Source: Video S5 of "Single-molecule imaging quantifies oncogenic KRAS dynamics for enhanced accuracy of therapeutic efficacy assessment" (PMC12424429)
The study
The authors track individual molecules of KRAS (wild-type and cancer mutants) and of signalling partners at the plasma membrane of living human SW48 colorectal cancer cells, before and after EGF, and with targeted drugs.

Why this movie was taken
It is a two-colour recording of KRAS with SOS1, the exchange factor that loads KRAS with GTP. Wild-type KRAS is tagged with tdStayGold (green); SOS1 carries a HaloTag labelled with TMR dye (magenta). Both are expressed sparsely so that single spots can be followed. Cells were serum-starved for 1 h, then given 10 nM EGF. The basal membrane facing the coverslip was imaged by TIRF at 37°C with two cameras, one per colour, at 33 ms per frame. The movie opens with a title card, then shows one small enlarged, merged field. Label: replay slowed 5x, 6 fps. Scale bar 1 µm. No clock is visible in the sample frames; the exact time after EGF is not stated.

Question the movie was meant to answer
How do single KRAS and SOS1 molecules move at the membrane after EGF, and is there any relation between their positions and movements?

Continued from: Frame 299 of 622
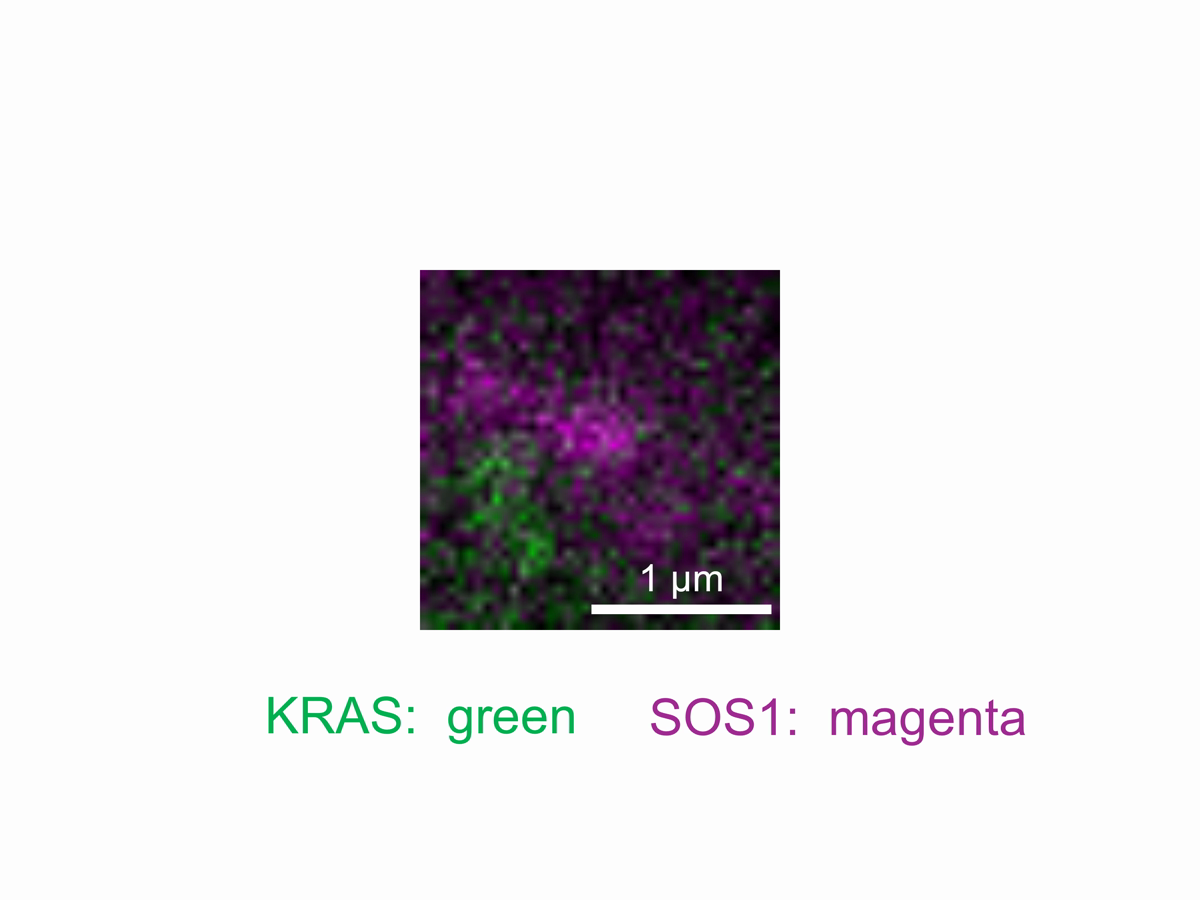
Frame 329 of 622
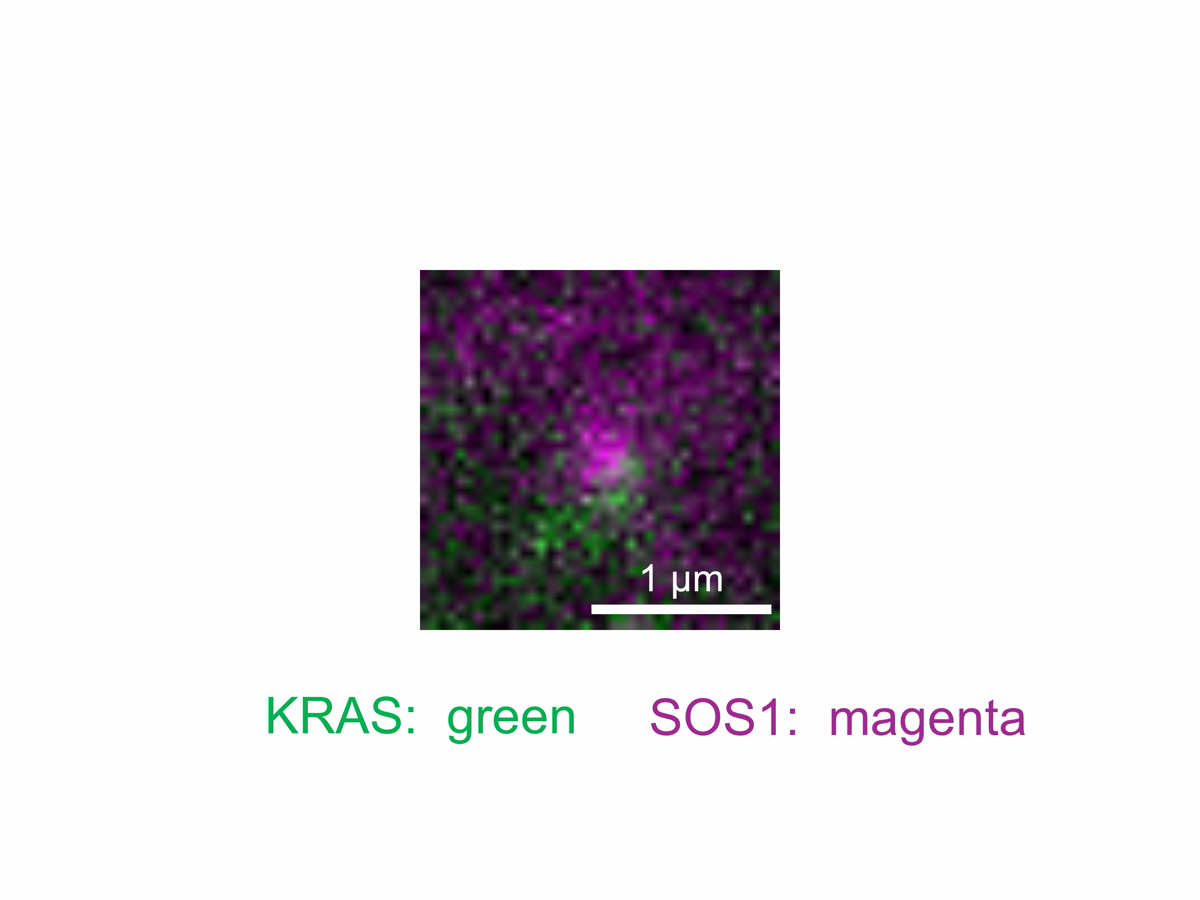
KRAS has now come close enough to SOS1 for their signals to overlap at SOS1's edge, the first possible encounter in this movie. Three exposures (about 100 ms) have passed. For the first two KRAS stayed about 0.6-0.65 µm away, hardly moving; then its signal stretched toward SOS1, with the near end about 0.2-0.25 µm from SOS1's centre. That late step of up to 0.5 µm in 33 ms is long but within reach of free diffusion at about 1 µm²/s, so nothing need have pulled KRAS in. The streak probably records KRAS moving during the exposure, so binding is not shown. If they do touch, SOS1 could load KRAS with GTP, or KRAS-GTP could occupy its allosteric site.

SOS1 has moved only about 0.1 µm, so KRAS did the approaching. SOS1's persistence again fits a slow attachment made before KRAS arrived, perhaps through GRB2. The fainter SOS1 patch did not last, so my suggested second landing is unsupported.

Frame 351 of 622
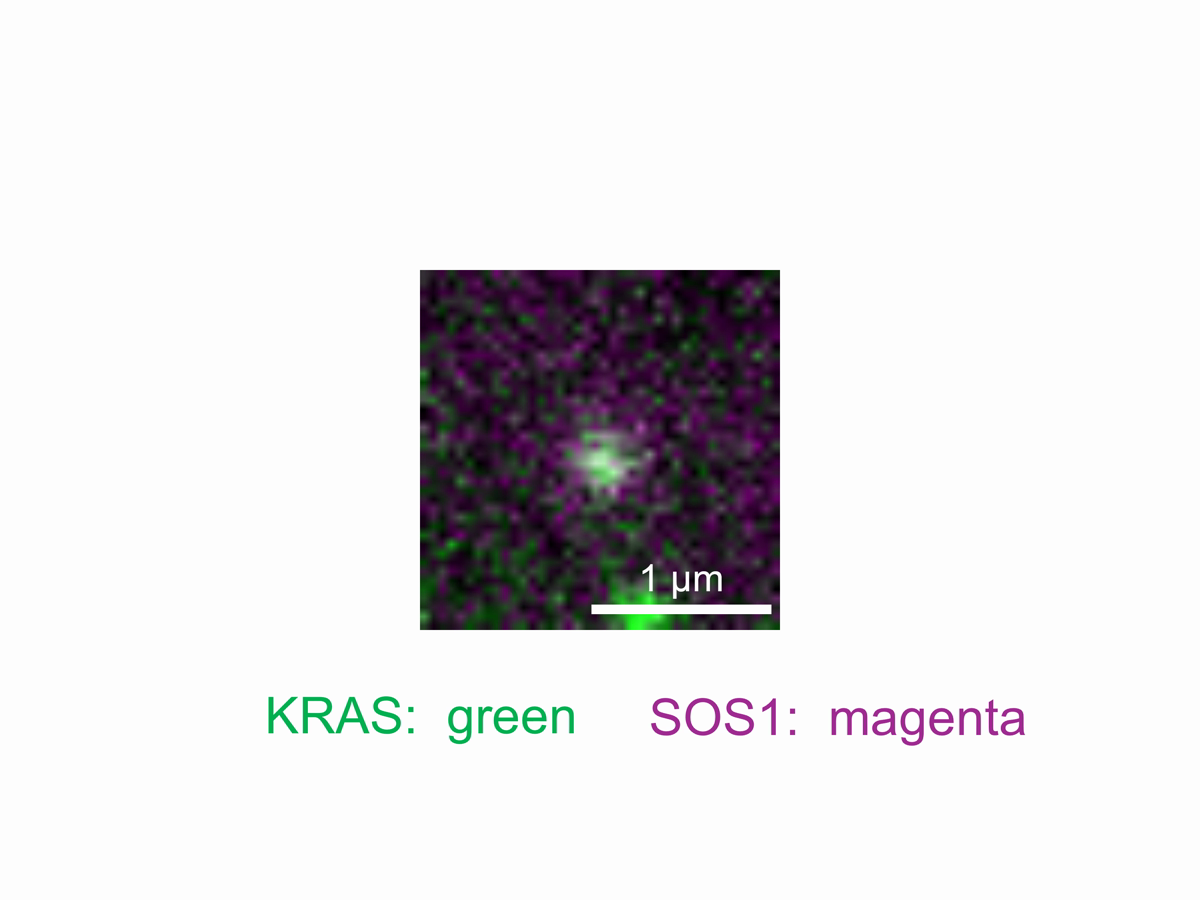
KRAS has probably been captured by the SOS1 complex: the two now share one compact spot, the strongest sign of binding so far. Two exposures (about 67 ms) have passed. KRAS lost its streaked shape and sat on SOS1 in the first of them, then moved only about 0.02 µm by the second, when free KRAS (about 1 µm²/s) would typically cover about 0.35 µm. SOS1 barely moved, so KRAS appears to have joined an already anchored partner. Their centres agree to about 0.02 µm, which also makes a large camera offset unlikely.

KRAS could be in SOS1's catalytic pocket, being loaded with GTP, or held at the allosteric site; an unseen partner in the same complex could also hold it. SOS1 had been visible here for only about 0.2 s when KRAS joined. In reconstituted membranes, full-length SOS takes tens of seconds after recruitment to become fully active [PMC11480760], so productive exchange should not be assumed. The stay covers only two exposures, so chance remains possible. KRAS's later dimming could be focus, photophysics or early departure. A second KRAS has entered about 0.9-1.0 µm away, too far to be bound to this SOS1.

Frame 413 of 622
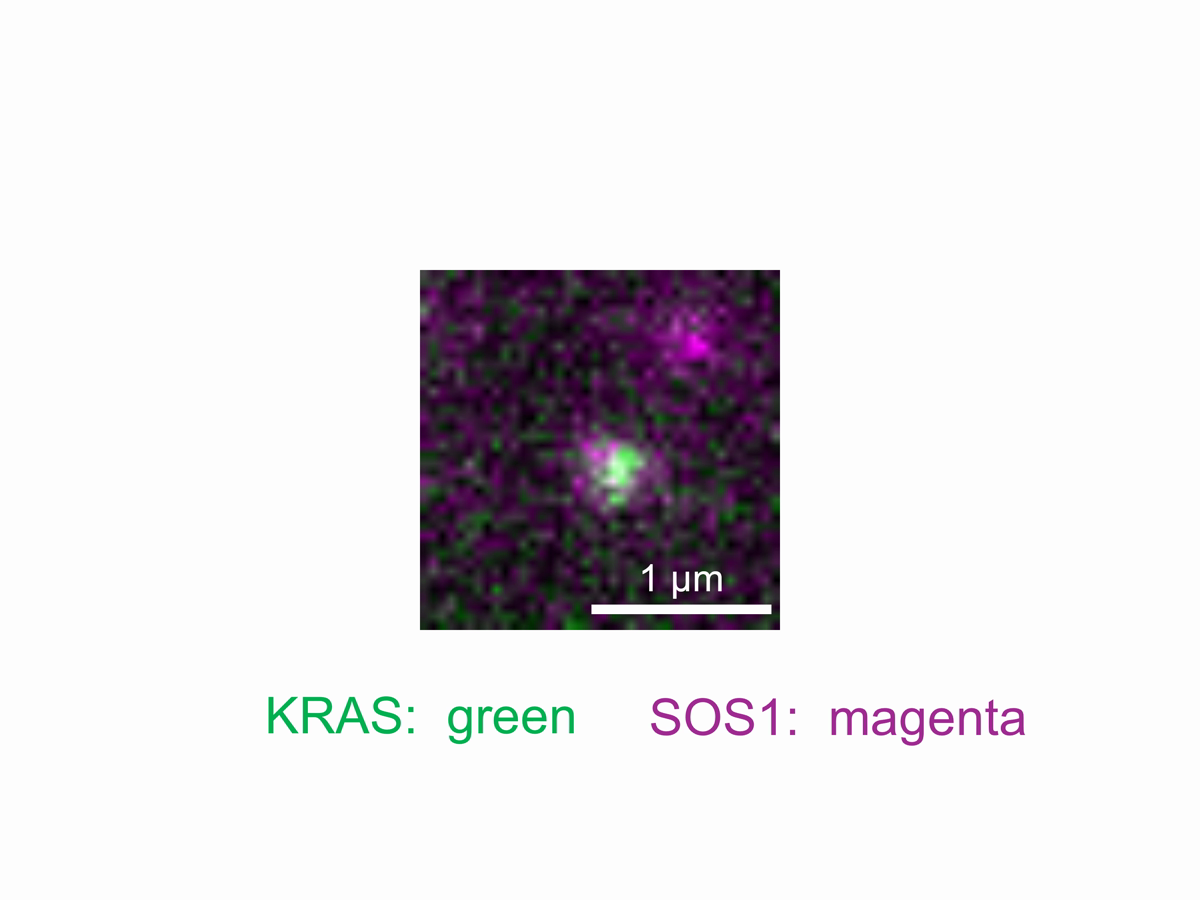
KRAS stays with SOS1, which makes binding within one complex much more likely than a chance crossing. This interval adds six exposures (about 0.2 s), bringing the shared stay to eight exposures, about 0.25 s. Free KRAS (about 1 µm²/s) would typically cover about 0.9 µm in 0.2 s, yet the joint spot has drifted only about 0.1 µm, in steps of 0.02-0.04 µm. KRAS has therefore taken on SOS1's slow motion, as expected if a GRB2-receptor complex anchors both. KRAS's earlier dimming was not departure, since its signal recovered.

The stay could be a catalytic exchange or KRAS held at SOS1's allosteric site, which might help retain SOS1. An unseen shared partner or a small membrane trap remains possible. KRAS now sits only about 0.04 µm off SOS1's centre, so there is no sign of separation.

The second KRAS lingered at the field edge, shifting little along it for most of the interval, before fading. No labelled SOS1 was beside it. It is cut off by the edge, but it hints that KRAS can also slow without a labelled SOS1, perhaps on unlabelled SOS1 or another partner. Another SOS1 has just appeared about 0.8 µm from the pair, probably newly recruited from the cytosol, though rapid sideways entry is possible.

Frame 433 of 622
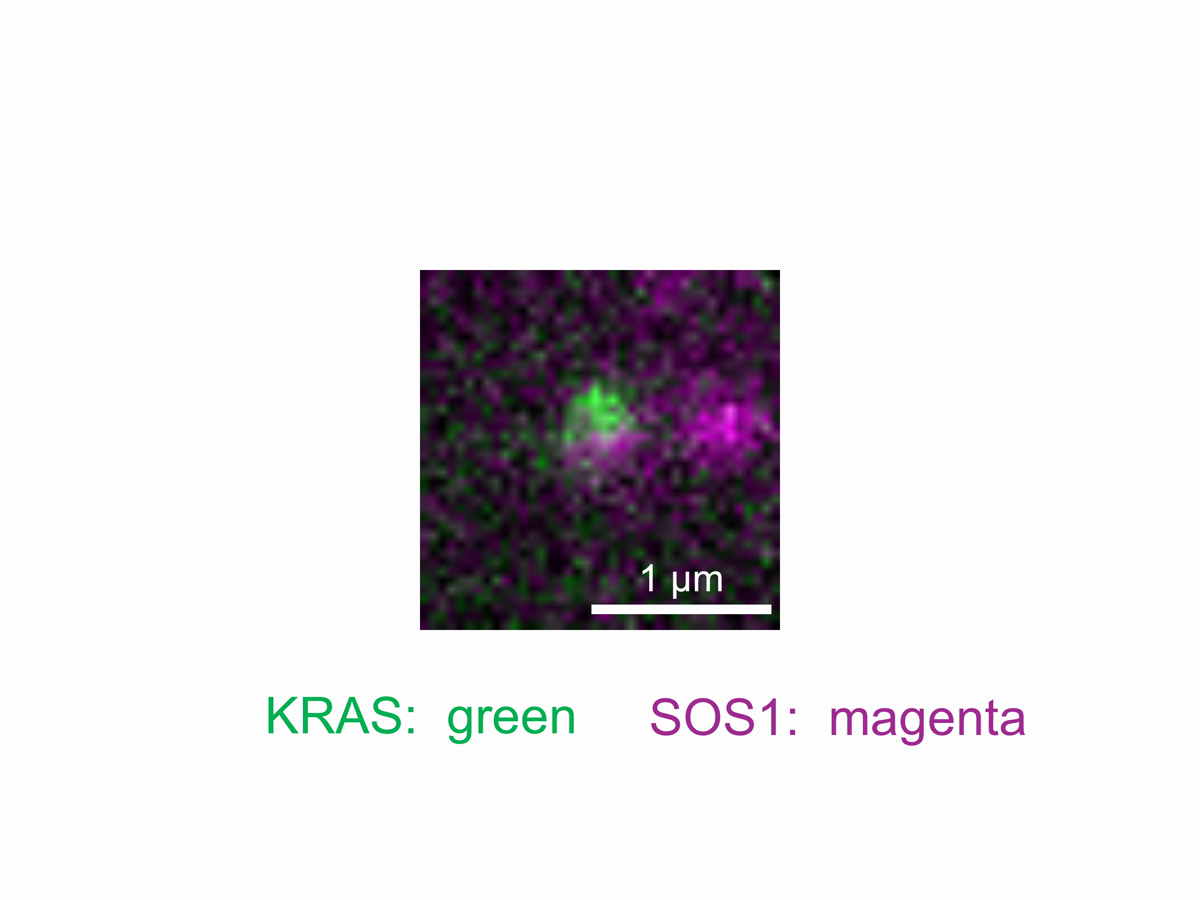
KRAS is probably starting to leave SOS1. Two exposures (about 67 ms) have passed. In the first, the two stayed overlapped within about 0.02 µm and drifted together by about 0.1 µm, extending their shared stay to nine exposures, about 0.3 s. KRAS then stepped about 0.2 µm while SOS1 moved only about 0.06 µm, leaving their centres about 0.17 µm apart. This is several times the earlier offset and too far for direct contact, and KRAS's faint tail back toward SOS1 suggests that it moved off during this exposure. KRAS has then been released, as expected once exchange ends or an allosteric hold breaks, though one step cannot exclude a passing stretch of the complex or quick rebinding.

The other SOS1 blurred, then appeared about 0.5 µm away, beside the pair but still about 0.7 µm from KRAS. If it is the same molecule, it moves much faster than the anchored SOS1, perhaps on lipids alone; a new landing is equally possible.

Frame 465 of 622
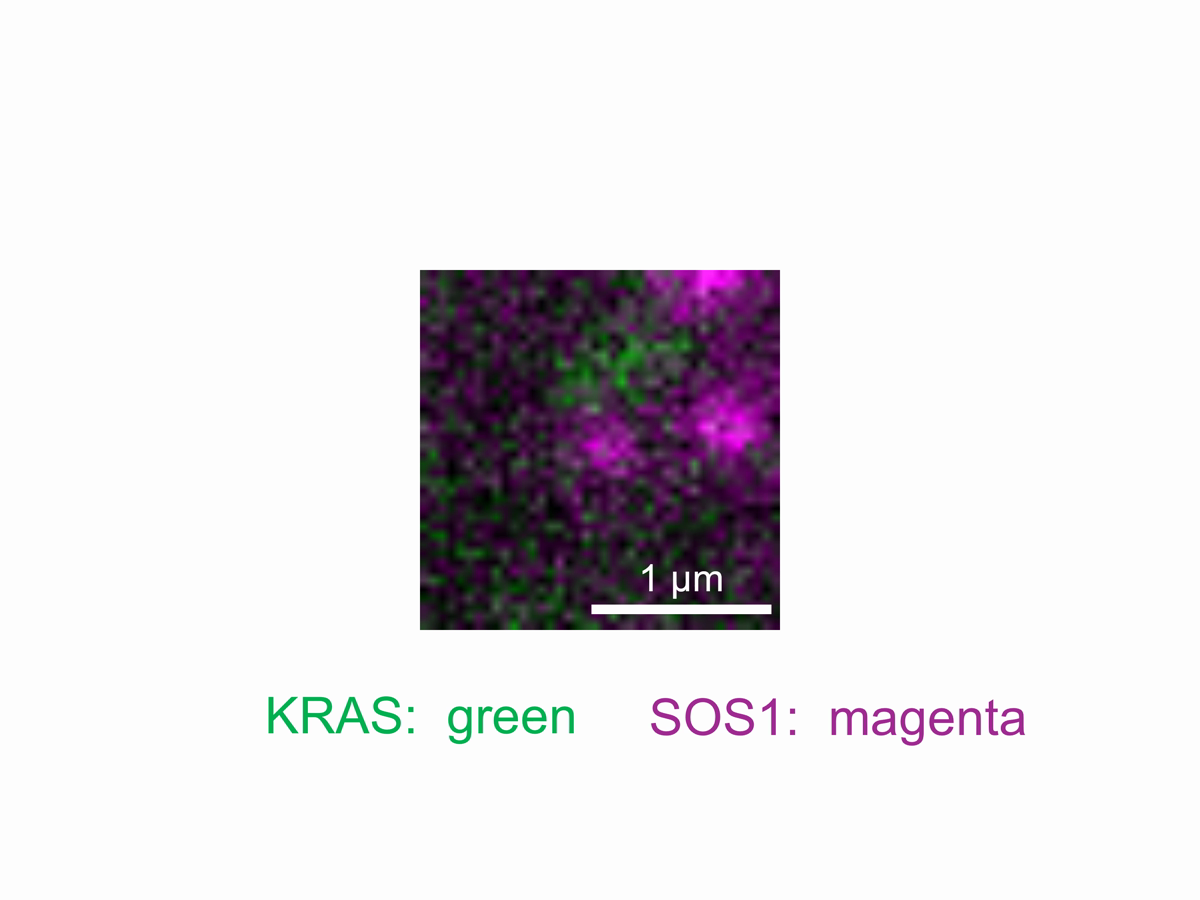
KRAS has very probably been released, while SOS1 stays behind on the membrane. Three exposures (about 100 ms) have passed. KRAS moves away in steps of about 0.3-0.4 µm per exposure, reaching nearly 0.7 µm from its former partner before a diffuse signal reappears about 0.5 µm away. Such steps correspond to roughly 0.8 µm²/s, close to the fast state of KRAS4B in HeLa cells [PMC7060043], so KRAS has regained the mobility it lost during the roughly 0.3 s stay, when its steps were about ten times shorter. SOS1 shifts only about 0.1 µm, so this KRAS was not its sole anchor; a GRB2-receptor complex or unlabelled RAS probably holds it. Departure fits completed exchange, leaving SOS1 free to load another RAS, but KRAS's nucleotide state is unseen.

The second SOS1 barely moves, which weakens my idea of fast diffusion on lipids and favours a new, anchored landing. KRAS passes about 0.4 µm from it without visible capture. A third SOS1 has appeared at the field edge, by recruitment or sideways entry.

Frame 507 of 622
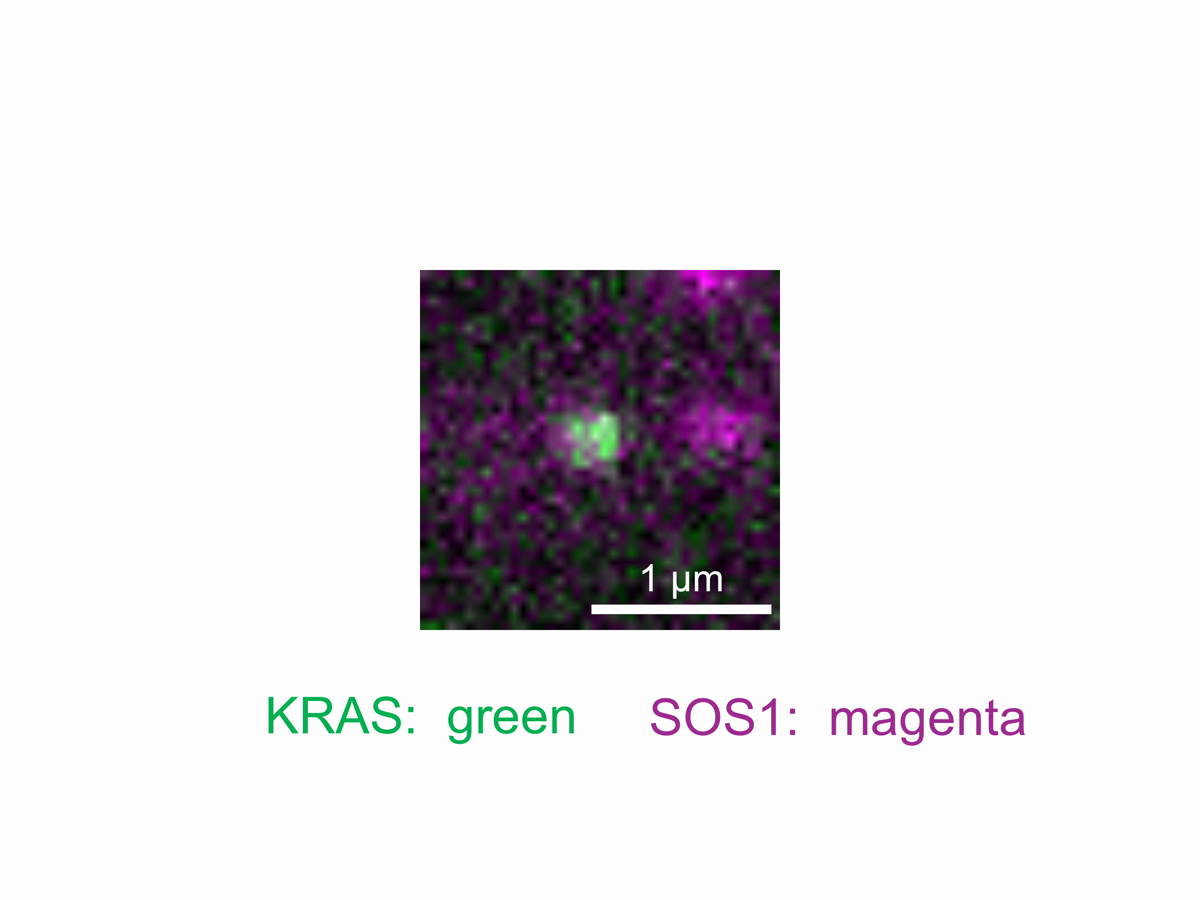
SOS1 may be capturing KRAS a second time, as expected if an anchored exchange factor works on one RAS after another. Four exposures (about 130 ms) have passed. KRAS first moved to about 0.7 µm from its former partner, then returned in steps that free diffusion can explain; its streaked signal reached SOS1 and became a compact spot there. SOS1 shifted only about 0.1 µm, so again KRAS did the approaching.

The overlap has lasted only two exposures, including the arriving one, so binding is less secure than in the 0.3 s stay. KRAS's sharper signal and its step of only about 0.02 µm do suggest that it has slowed. The captured KRAS may be the one released earlier or another, because a second KRAS briefly appeared at the field edge. A GDP-bound newcomer could be loaded with GTP, whereas a returning KRAS-GTP could occupy SOS1's allosteric site. A membrane trap holding both also remains possible.

The other two SOS1 molecules stay nearly in place without visible KRAS.

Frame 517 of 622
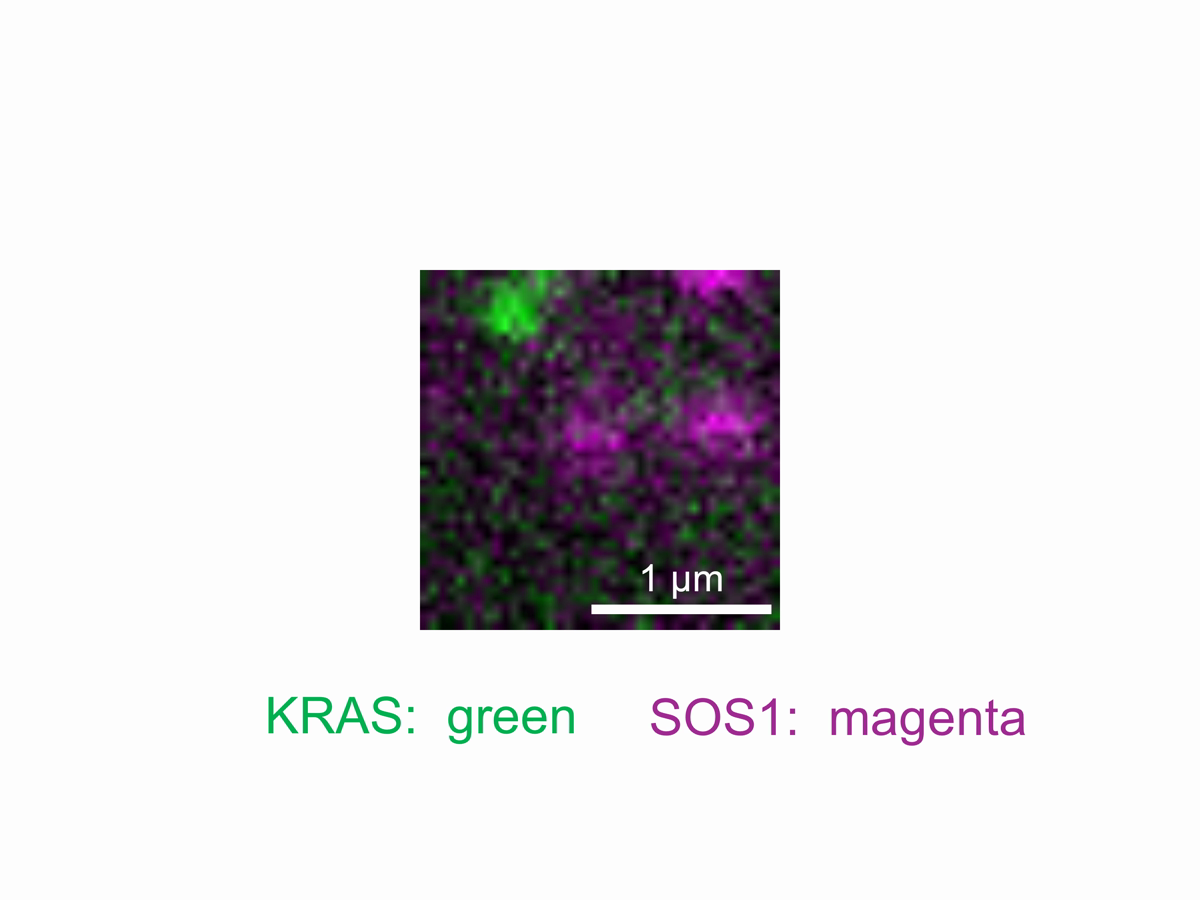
SOS1 has lost its second KRAS almost at once, so this meeting was either a very short binding or a chance crossing. One exposure (33 ms) has passed, and the KRAS signal at SOS1 is back at background. The overlap therefore covered only two exposures, well under 0.1 s, against roughly 0.3 s for the first stay, and my earlier reading of a second capture now looks too strong. An unproductive contact, or a brief binding without exchange, would fit equally well.

A KRAS now appears about 0.85 µm away. Free KRAS at about 1 µm²/s would typically cover about 0.35 µm in this time, so one molecule making this trip is very unlikely. It is more plausibly the second KRAS seen near that edge, with the first having diffused away, blinked or bleached.

SOS1 remains within about 0.1 µm of its earlier place, again showing that its anchor does not depend on this KRAS. The other two SOS1 molecules also hold their positions, without visible KRAS.

